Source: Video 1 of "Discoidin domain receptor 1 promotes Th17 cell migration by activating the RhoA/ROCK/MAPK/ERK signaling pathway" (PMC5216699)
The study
The authors polarise human naive CD4+ T cells from donor blood into Th17 cells, place them in three-dimensional gels of rat-tail type I collagen, and test whether the collagen receptor DDR1 has a role in how they move, and through which signals.

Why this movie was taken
It compares cells in gels after two treatments. Left panel, labelled "Control siRNA": Th17 cells transfected with a non-silencing siRNA. Right panel, labelled "DDR1 siRNA": Th17 cells transfected with an siRNA against DDR1. All cells were loaded with calcein AM, a dye that fills living cells, shown here in greyscale (bright cells on a dark background); it does not report DDR1 or signalling. The collagen itself is not visible. Live spinning disk confocal imaging, 10X objective, at 37°C; per the methods, one frame every 30 s for 30 min, which fits the 61 frames. No clock or scale bar is printed.

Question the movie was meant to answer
Does the motility of Th17 cells in 3D collagen differ between control siRNA and DDR1 siRNA, and if so, how?

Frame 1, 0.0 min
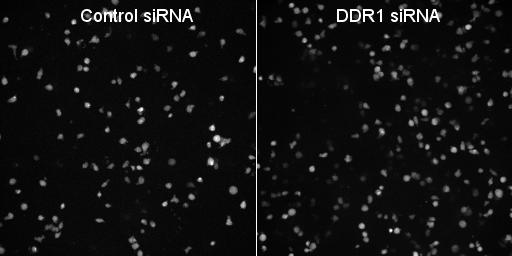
Human Th17 cells, effector T cells that must cross collagen-rich tissue to reach sites of inflammation, sit scattered through a type I collagen gel. In other 3D work, T cells crawl in an amoeboid way: actin polymerisation pushes the front outward, myosin II contraction squeezes the rear, and the cell threads between fibres, often with little need for integrin adhesion (PMC2276041). DDR1 is a receptor tyrosine kinase that binds fibrillar collagen directly, so it could supply traction or signal to the motility machinery. Lowering it by siRNA tests whether these cells need it, although knockdown is usually partial and this movie does not show how much DDR1 remains.

Cells in both gels are alive, since they have cleaved calcein AM and held the dye behind intact membranes. The DDR1 siRNA gel holds nearly twice as many cells in view. Both populations start with a similar mix of shapes: most cells are compact, and roughly one in five is clearly elongated, with tapered tails or forked protrusions easiest to see among the controls. Rounding could mean a resting cell, one between steps, or simply one seen end-on or out of focus. One frame cannot show movement; what matters next is whether the cell bodies change position.

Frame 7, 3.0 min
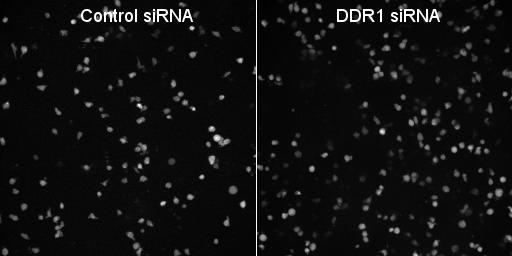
Control Th17 cells are crawling through the collagen, and many reshape from one half-minute to the next. One cell on the left side of the control gel stretches, shortens and stretches again while its body advances about one cell length. A neighbour alternates between round and elongated, so roundness can be a passing phase of a motile cell, as the first note allowed. A cell in the upper middle of the gel forks and then draws out into a slender shape with a long process, showing that reshaping need not carry the body far. These cycles probably reflect actin-driven extension followed by actomyosin contraction, though calcein shows neither. Since the cells move in different directions while some round neighbours stay put, gel drift cannot explain it.

In the DDR1 siRNA gel, most cells stay close to where they began and remain compact, with a few shifting or reshaping: about four in five starting positions are still occupied, against about half among the controls. This hints that DDR1 supports displacement, but three minutes is short, and differences in cell density or gel structure could contribute.

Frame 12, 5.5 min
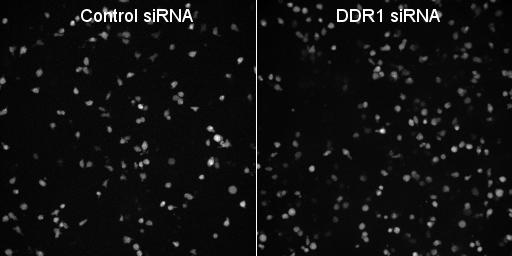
Control Th17 cells keep alternating between extension and shortening, but only some cycles carry the body forward. The slender cell in the upper middle draws in its long process within about two minutes and ends compact beside its neighbour, probably by actomyosin contraction. Lower down, an initially triangular cell rounds up, briefly becomes lobed and advances about one cell length. Another elongated cell rounds, then pinches into two lobes joined by a waist while barely advancing. In confined leukocytes, a waist like this often forms where the body or nucleus squeezes through a narrow gap. That is a guess here, since the fibres are unseen and a second cell could overlap it.

In the DDR1 siRNA gel, most cells still hold their positions, but the knockdown population is not inert. One cell left of centre elongates and shifts about a cell length, and the brightest cell extends short protrusions without travelling. Some shape-changing machinery therefore still works. Reshaping is weaker than in the controls as well, but displacement is reduced more, and residual DDR1 could explain the movers.

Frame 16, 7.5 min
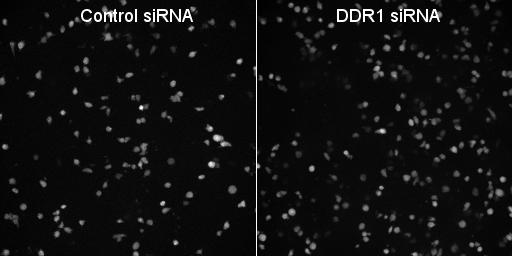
Control Th17 cells are uncoupling front from rear as they move. In one of two neighbours near the upper left of the gel, the body shifts about a cell length while a thin tail stays behind, still drawn out after 1.5 minutes. The other extends a similar tail and takes it back within half a minute. Actomyosin contraction probably pulls such tails in, and the persistent one may be adherent or snagged on fibres.

The two-lobed cell collapses into one compact body within 30 seconds, favouring a single deformed cell over two overlapping ones, though not proving passage through a gap. Elsewhere, two adjacent control cells stretch and separate in opposite directions, and a dim cell advances more than a cell length along a fairly steady path, brightening as it probably climbs into focus.

DDR1 siRNA cells still mostly stay put, including the brightest, which only changes outline. A few elongate or shift slightly, again suggesting reduced displacement rather than complete arrest.

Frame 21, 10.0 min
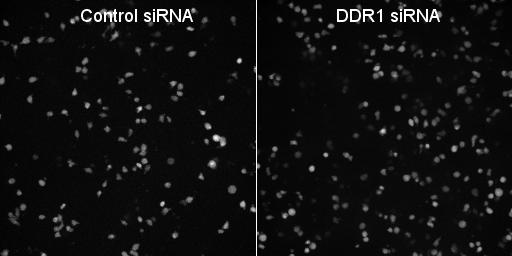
Control Th17 cells are migrating unevenly, some travelling steadily while immediate neighbours only reshape. In the left-centre of the gel, one cell advances about two and a half cell lengths between two neighbours that keep their places. It stretches and bends midway, then becomes compact again. Such bending would suit a soft amoeboid cell following a curved path between fibres, though the matrix is unseen. The long-tailed cell near the upper left does not pull its tail in behind it. Its body slides back toward the tail by a little under a cell length by 8.5 minutes and stays there, while the tail tip keeps its place. A rear held by adhesion or snagged on fibres would fit, with the cell recoiling after its front lets go, whereas its neighbour pulls away by roughly a cell length. Near the upper edge, control cells spread into a loop of processes around a dark gap, perhaps probing around matrix, though overlapping cells could look the same.

DDR1 siRNA cells again mostly stay put. The brightest cell turns from elongated to compact in place, so it can contract without travelling. A few near the inner edge of the gel regroup slightly, keeping the difference one of degree.

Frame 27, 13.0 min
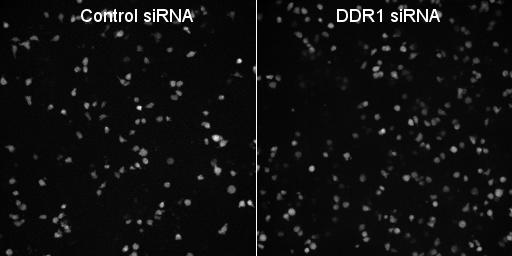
Control Th17 cells alternate between pauses and bursts of migration. To the right of the gel's centre, one cell holds its place for about 1.5 minutes, then covers nearly two cell lengths toward the gel's interior. It stretches along its path before becoming compact again, so standing still at one moment does not mark a cell as non-motile. Nearby, a bright cell slides about one body length along the side of a dim, rounder one that stays put, broadening briefly into a crescent. Soft amoeboid T cells could skirt an obstacle this way, though the two may lie at different depths. Two large, dim round control cells keep their positions, again arguing against gel drift.

Most DDR1 siRNA cells remain compact and near their starting points. A tight cluster near the inner edge opens into separate cells, and a few upper cells shift by about a cell length. The reduced displacement persists, consistent with DDR1 supporting movement, but its signalling is not visible here.

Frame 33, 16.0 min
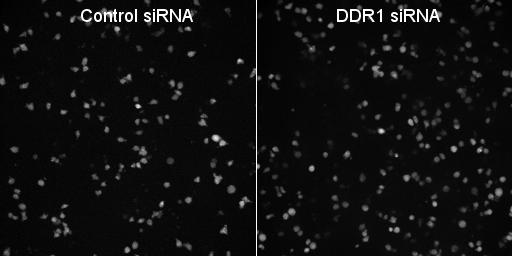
Control Th17 cells are still migrating halfway through the recording, so their movement was not just a brief burst after imaging began. Near the inner edge of the gel, one cell advances steadily by about two cell lengths. It elongates midway, then becomes compact again, while a large, dim round neighbour stays put. If the cell is 8-10 µm across, it is moving at roughly 5-7 µm per minute, within the range reported for T cells in collagen.

Two pairs of control cells near that edge close the gap between them. In the upper pair, one cell flattens against the other as its partner broadens; in the lower pair, a protrusion bridges the narrowing space. They may be touching or using a shared path, but overlap at different depths remains possible.

Most DDR1 siRNA cells keep almost the same arrangement, with only small shifts and outline changes. Their reduced displacement therefore looks sustained rather than a chance pause, though residual DDR1 and gel differences remain unmeasured.

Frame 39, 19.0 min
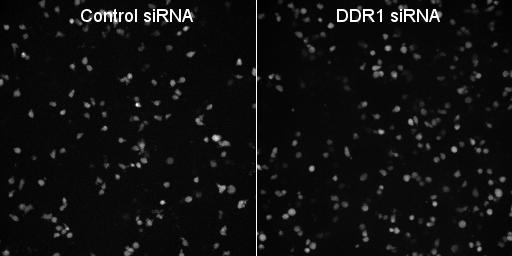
Control Th17 cells keep migrating, and pulling in a process can go together with moving the whole body. Near the inner edge of the gel, a branched cell with a long process draws it in within about a minute and becomes compact. It then travels to the side of a large, dim round cell that holds its place, having covered more than a cell length, and puts out new protrusions there. Actomyosin contraction followed by fresh actin-driven extension would fit. On the far left, another control cell advances fairly steadily by over a cell length. The slightly higher pair near the inner edge merges into a crescent, then a forked outline, so contact and overlap still cannot be separated.

DDR1 siRNA cells largely keep their arrangement. Two in the left half elongate almost in place, and an upper cluster loosens slightly, again showing reshaping with little displacement. The brightest knockdown cell gains a faint process on one side, which fades again while the body stays where it is; a dim neighbour may contribute to it. The cell dims by about a fifth over these three minutes, no more than it has varied before, so small focus or shape changes explain it better than dye loss or death.

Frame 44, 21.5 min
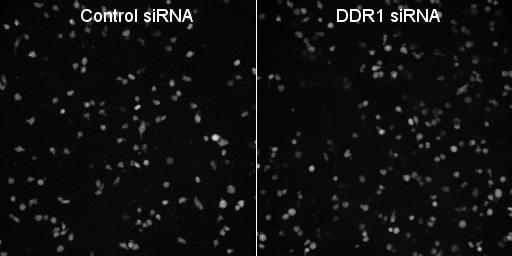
Control Th17 cells are now showing a full crawling sequence: body advance, a stretched rear, then tail retraction. Near the gel's centre, a large spread cell narrows into a teardrop and moves steadily toward the upper edge, trailing a long thin tail that shortens over the last minute as the body keeps advancing. Front extension followed by actomyosin-driven rear retraction is the likely mechanism, though overlapping cells blur its early outline.

The branched cell that had reached the large, dim round neighbour rounds up and leaves, covering about two cell lengths while that neighbour stays put. Their association was therefore transient. The higher forked outline becomes compact within a minute and holds its place as an adjacent cell passes it.

DDR1 siRNA cells mostly keep their arrangement. One left of centre shortens in place, while one in the upper right stretches with little displacement. Shape change thus persists with limited travel, consistent with DDR1 supporting displacement.

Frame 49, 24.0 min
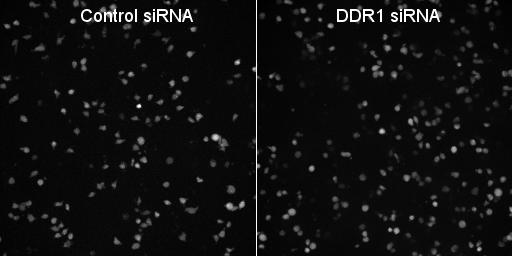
Control Th17 cells are still changing direction as well as shape, so front and rear are not fixed. The lower-right control cell that begins as a slanted spindle puts out a branch, passes through a triangular stage, then stretches along a new axis and shifts about one cell length toward the gel's interior. New actin protrusion at one side and retraction of the old process would explain this turn. A very bright control cell near the centre forks and then rounds up almost in place, while large, dim round neighbours hold their positions.

The earlier teardrop near the centre needs a more cautious reading: its outline becomes a column, then a compact body lies back toward the former tail while a dimmer one separates upward. It may have reversed, or two overlapping cells may have parted.

DDR1 siRNA cells largely keep their arrangement. The stretched upper-right cell shortens in place and one left of centre elongates, so deformation without much travel persists.

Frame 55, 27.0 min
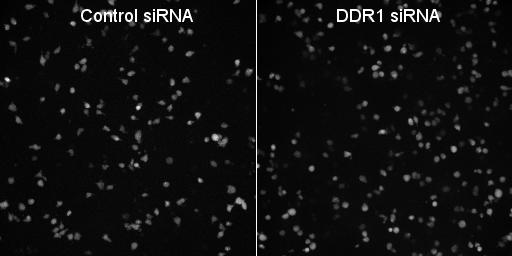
Control Th17 cells are still travelling at 27 minutes, and paused ones can restart. The compact body left near the centre after the earlier teardrop came apart holds still for about a minute, then draws out into a column and advances roughly one cell length toward the upper edge. Renewed actin-driven protrusion would explain this, though it does not settle whether that teardrop was one cell or two. Near the inner edge, another control cell covers about two cell lengths inward, while a large, dim round neighbour stays put.

A wide, dim control cell at lower right shrinks and fades over two minutes, probably crawling out of the focal plane, though dye loss is possible. The bright pair below the inner edge closes up, then resolves into at least three lobes, so overlapping cells cannot be excluded.

DDR1 siRNA cells keep nearly the same arrangement. A bright one at their centre flattens and dims in place, while a pair left of it becomes triangular, again deformation without travel.

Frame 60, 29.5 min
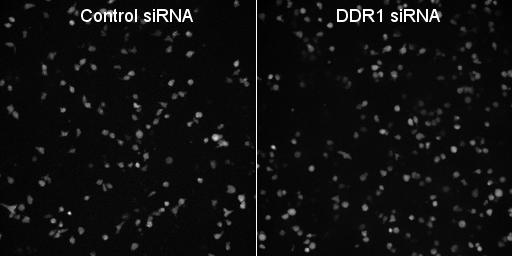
Control Th17 cells are still migrating and remodelling near the end of the half hour. The column-shaped cell near the centre holds its length for about 1.5 minutes, then shortens into a compact round body with little net travel, probably through actomyosin contraction. At the far left, a control cell that has been coming into the field moves fully into view and inward by about a cell length. It becomes polarised, with a tapered tail pointing back the way it came; its branched outline at the end probably includes a neighbour it overlaps. The tangle of cells low in the gel disperses, and one leaves by more than a cell length before stretching into a spindle. Left of the column, an elongated outline parts into two bodies, more likely overlapping cells separating than division, since no mitotic rounding precedes it.

DDR1 siRNA cells largely keep their arrangement. The triangular one left of centre draws out into an irregular strip almost in place. Knockdown cells thus still deform, but they reshape about half as much as controls from one half-minute to the next and travel even less, consistent with DDR1 supporting displacement through collagen; the signals involved remain unseen.

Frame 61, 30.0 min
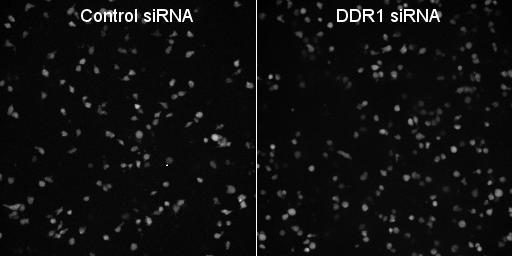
Control Th17 cells are still reshaping in the final half-minute, so their motility machinery remains active at the end of the recording. Near the inner edge of the gel, a three-pronged cell resolves into a spindle almost in place, and two compact cells above it stretch into spindles with little travel. Actin protrusion along one axis while other processes retract would explain this polarisation, which may precede another step. Higher up, a lobed cluster shifts by about a cell length against the edge of the field, where part of it is probably hidden, so its compact look is not evidence of rounding. The large, dim round cells keep their places.

DDR1 siRNA cells hold nearly the same arrangement, and the irregular strip left of centre persists. After 30 minutes, a cell still occupies more than half of the knockdown starting positions, but only about one in eight of the control ones. Knockdown cells also change shape less, so they are quieter overall rather than only failing to travel. That supports a role for DDR1 in Th17 motility through collagen, but one field per condition cannot exclude gel differences or off-target siRNA effects, or show whether traction or signalling is lost.

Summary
Th17 cells crossing collagen must turn shape change into displacement. Control cells did this throughout the 30 minutes. By 3 min they were extending, shortening and advancing in different directions, probably through actin-driven protrusion and actomyosin contraction, which calcein cannot show. Migration was intermittent: some cells reshaped in place, one stayed tethered by its tail, and one paused for about 1.5 min before covering nearly two cell lengths (10-13 min). Movement was still evident at 16 min, turning at 24 min, and restarting after a pause by 27 min. By 30 min only about one in eight control starting positions still held a cell. A few large, dim round cells crept by about half a cell diameter or less, so gel drift cannot explain the rest.

DDR1 siRNA cells kept much of their arrangement: more than half of their starting positions were still occupied at 30 min. They stayed calcein-loaded and some elongated, shortened or shifted slightly, so they were neither inert nor obviously dying. Their reshaping was weaker than in controls, their travel weaker still, and the gel grew quieter with time while the controls did not. DDR1 probably supports both active deformation and its conversion into travel, by adhesion, signalling or both.

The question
Yes: motility differs. Among cells that could be tracked, controls moved on average about two-thirds of a cell diameter in five minutes and knockdown cells about one-fifth. About 22% of control intervals, but only 2% of knockdown ones, exceeded a cell diameter. Fast controls are lost most easily in tracking, so the gap is probably underestimated. Comparing the 7.5, 16, 24 and 30 min frames shows it by eye: the control pattern rearranges, while many knockdown cells remain recognisable in place.

The movie answers clearly for these two fields, but only partly for the general question. It shows reduced displacement, not complete arrest, and gives no replicates or knockdown level. The knockdown gel holds nearly twice as many cells, and gel structure or off-target siRNA effects remain possible. The signals involved are not visible.

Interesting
First, some knockdown cells deform without travelling, as at 21.5 and 29.5 min, yet even cells that hardly move reshape less than comparable controls. DDR1 loss may therefore lower cortical activity itself, and not only its coupling to collagen. In later work, a kinase-dead DDR1 reduced human Th17 migration through collagen (PMC13360736), which favours signalling. Confidence is moderate. Imaging F-actin and myosin with labelled collagen, and rescuing with siRNA-resistant wild-type or kinase-dead DDR1, would separate the two.

Second, large, dim round control cells barely move while neighbours pass. In other collagen work, only 20-50% of T cells migrate spontaneously, and the rest are briefly active or stay spherical (PMC2276041). They could also be damaged or less activated, and dimness may only reflect focus. Their near-immobility is fairly certain, their identity is not. Z-stacks with viability, IL-17A and DDR1 staining would test this.

Third, one control cell at the upper left keeps a thin tail whose end stays within about a cell length of one spot from 0 to 30 min, while its body extends, recoils (8.5 min) and reaches out again with almost no net travel. Its rear may be stuck or snagged. Confidence is high for the tether, low for the cause, since this is one cell. Fibre imaging, myosin or ROCK inhibition and 3D tracking of pause lengths in both conditions could tell.

